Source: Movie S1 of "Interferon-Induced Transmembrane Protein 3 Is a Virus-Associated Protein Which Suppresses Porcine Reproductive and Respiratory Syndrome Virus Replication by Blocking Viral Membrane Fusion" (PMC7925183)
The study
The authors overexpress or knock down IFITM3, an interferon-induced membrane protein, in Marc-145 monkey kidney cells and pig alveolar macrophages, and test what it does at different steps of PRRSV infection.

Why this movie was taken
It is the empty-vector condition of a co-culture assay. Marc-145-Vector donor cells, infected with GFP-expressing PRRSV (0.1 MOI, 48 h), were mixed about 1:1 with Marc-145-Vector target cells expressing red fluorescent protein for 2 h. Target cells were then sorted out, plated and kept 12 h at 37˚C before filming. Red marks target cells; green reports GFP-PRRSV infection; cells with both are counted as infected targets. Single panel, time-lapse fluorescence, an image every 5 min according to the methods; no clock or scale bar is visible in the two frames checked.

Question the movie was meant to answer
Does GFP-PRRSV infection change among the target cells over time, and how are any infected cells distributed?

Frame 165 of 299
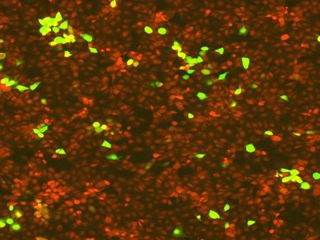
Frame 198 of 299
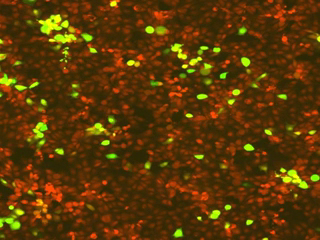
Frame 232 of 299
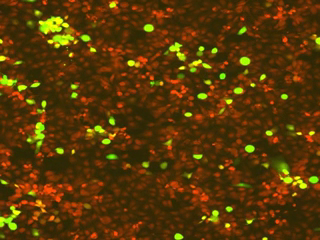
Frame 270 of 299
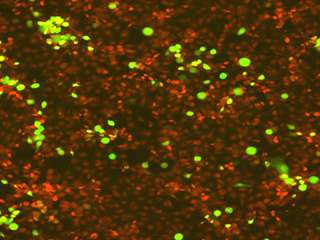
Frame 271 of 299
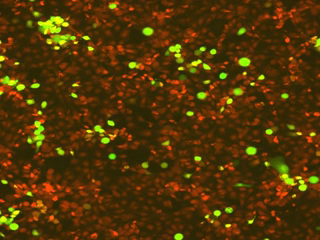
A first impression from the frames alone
Late infected cells stall at low GFP for many hours. Seen: early infected cells go from barely visible to bright in about one to two hours. Two cells below the central group, visible by about frame 171, are still dim past frame 281, and a very faint cell near the isolated pair, visible from about frame 213, is still faint at frame 299. These are hours of near-constant low signal. Inference: later infections may meet an antiviral state set up by earlier ones, start from defective or reporter-damaged genomes, or occur in poorly permissive cells. A stall in expression is a different explanation of the plateau from a lack of new entry. Passive uptake of leaked GFP, or a dim out-of-focus cell, would look similar.

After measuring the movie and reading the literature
Later-infected cells make viral reporter more slowly
In this dish of monkey kidney cells, cells that first lit up late with the green virus reporter brightened more slowly than the typical early cell (33 of 33 late cells), for reasons the movie cannot settle.

When a virus moves through a sheet of cells, do the last cells infected make viral products as fast as the first? In this movie they do not, but the reason is untested: there is no antigen stain, interferon readout or aged mock dish, and the one timing test of cause that could be run was weak.

The first reader's three cells are real but overstated. Two beside a gap light up around frames 156-165 and rise for some 40 frames before levelling; one becomes quite bright, the other moderate until it vanishes by frame 297. The third is faint throughout, but visible by frame 134, not 213.

Across 100 cells with a clean start, those lighting up before frame 75 gain about 5.6 grey levels per frame and those after 190 about 1. All 33 cells starting after frame 160 are slower than the early median, though 5 of 36 early cells are slow too. The fall is not perfectly smooth, but holds in isolated cells. Steady green floor, background and focus make a display change unlikely. Movie S2, with IFITM3-overexpressing cells, repeats the fall in level clearly and in slope only weakly.

Why? A cell's level does not depend on infected area nearby, and S2 slows with about a quarter of the green area. Uninfected cells in S1 also slow and dim. I lean, at about 40%, to a dish-wide decline. But that predicts dim cells should level off together, and they do so poorly: only 4 of 14 early-onset dim cells level off in frames 187-240, rise duration does not significantly shorten when follow-up is equal, and 10 of 44 dim cells still rise after frame 230. In S2, red-cell motility stays flat for most of the movie. Late infection of less permissive cells fits known PRRSV behaviour, and a diffusing antiviral factor would leave no local gradient, although one study found IFN-alpha unchanged in these cells. Onset and time in the dish cannot be separated at fixed age.

Fig 10 and its supplement show infected area, endpoint images and flow plots, with dim cells present but undated. Weaker reporter during spread is known for VSV with defective particles. I found no onset-resolved account for PRRSV in these searches. The result is modest: a fixed GFP threshold will miss some late infections. Blocking JAK signalling, staining nucleocapsid, and adding fresh virus to equally aged mock dishes would separate the explanations.

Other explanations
1. Poorly permissive cells infected later (about 22%). For: Marc-145 cells differ in permissiveness to free PRRSV (PMC1635561); early cells also include slow ones (5 of 36); levelling times are scattered among early dim cells. Against: does not by itself predict the extra deceleration (p = 0.03 for one of two ratios).
2. Diffusible antiviral state (about 20%). For: progressive fall; a diffusing factor need leave no local gradient; viperin rises after PRRSV in Marc-145 (PMC4883763). Against: no neighbour effect; S2 slows with about a quarter of the green area, though in another cell line; the same paper finds IFN-alpha unchanged.
3. Defective or damaged genomes, or lower input per cell (about 12%). For: defective particles delay and lower reporter in VSV (PMC5600374). Against: simple mixture expects some bright late cells; 1 of 33 passes 150, but 10 of 33 pass 100. Not tested further.
4. Optics or display (about 4%). For: red median dims about 40%; background jumps at 272-280. Against: green floor and median constant over 81-221, saturated pixels rise to 241; A loses about 15%; sharpness constant; fits stop at 269.
5. Leaked GFP uptake or blurred cells (about 2% for the trend). Unlikely for A and B, which are whole rounded cells; not excluded for the faintest such as F.

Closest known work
Nearest: PMC1635561 (opened), PRRSV in MARC-145: few permissive cells first, then clusters by cell-to-cell transfer; fixed cells, no single-cell rates. What is left as new is only the fall of single-cell reporter rise with onset time, in 2 movies.
PMC5600374 (opened): VSV with defective particles; reporter lowered, delayed, patchy during spread; cause engineered.
PMC4984635 (opened): VSV plaques in rings representing rounds of spread; averages, not tracked cells.
PMC8100109 (opened): single-cell poliovirus GFP curves; slope and maximum vary widely; no comparison of early and late rounds.
PMC4883763 (opened): viperin up, IFN-alpha unchanged after PRRSV in Marc-145.
PMC5094736 (abstract only): HIV cell-to-cell spread gives earlier onset.

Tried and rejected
My own earlier claim that dim cells stop brightening together near frames 187-240: narrowed, since only 4 of 14 early-onset unsaturated cells do so and the equal-window test is not significant. Local-neighbour effect: none. Duplicate frames: none. Background jump 272-280: real, excluded. Drift: near zero. Red bleed-through: subtracted. Possible double-counting of tracks 134 and 93 seen in the montage: no pair within 5 px, statistics unchanged. Rise duration vs onset rho -0.35: mostly unequal follow-up, -0.24 and not significant when equalised.

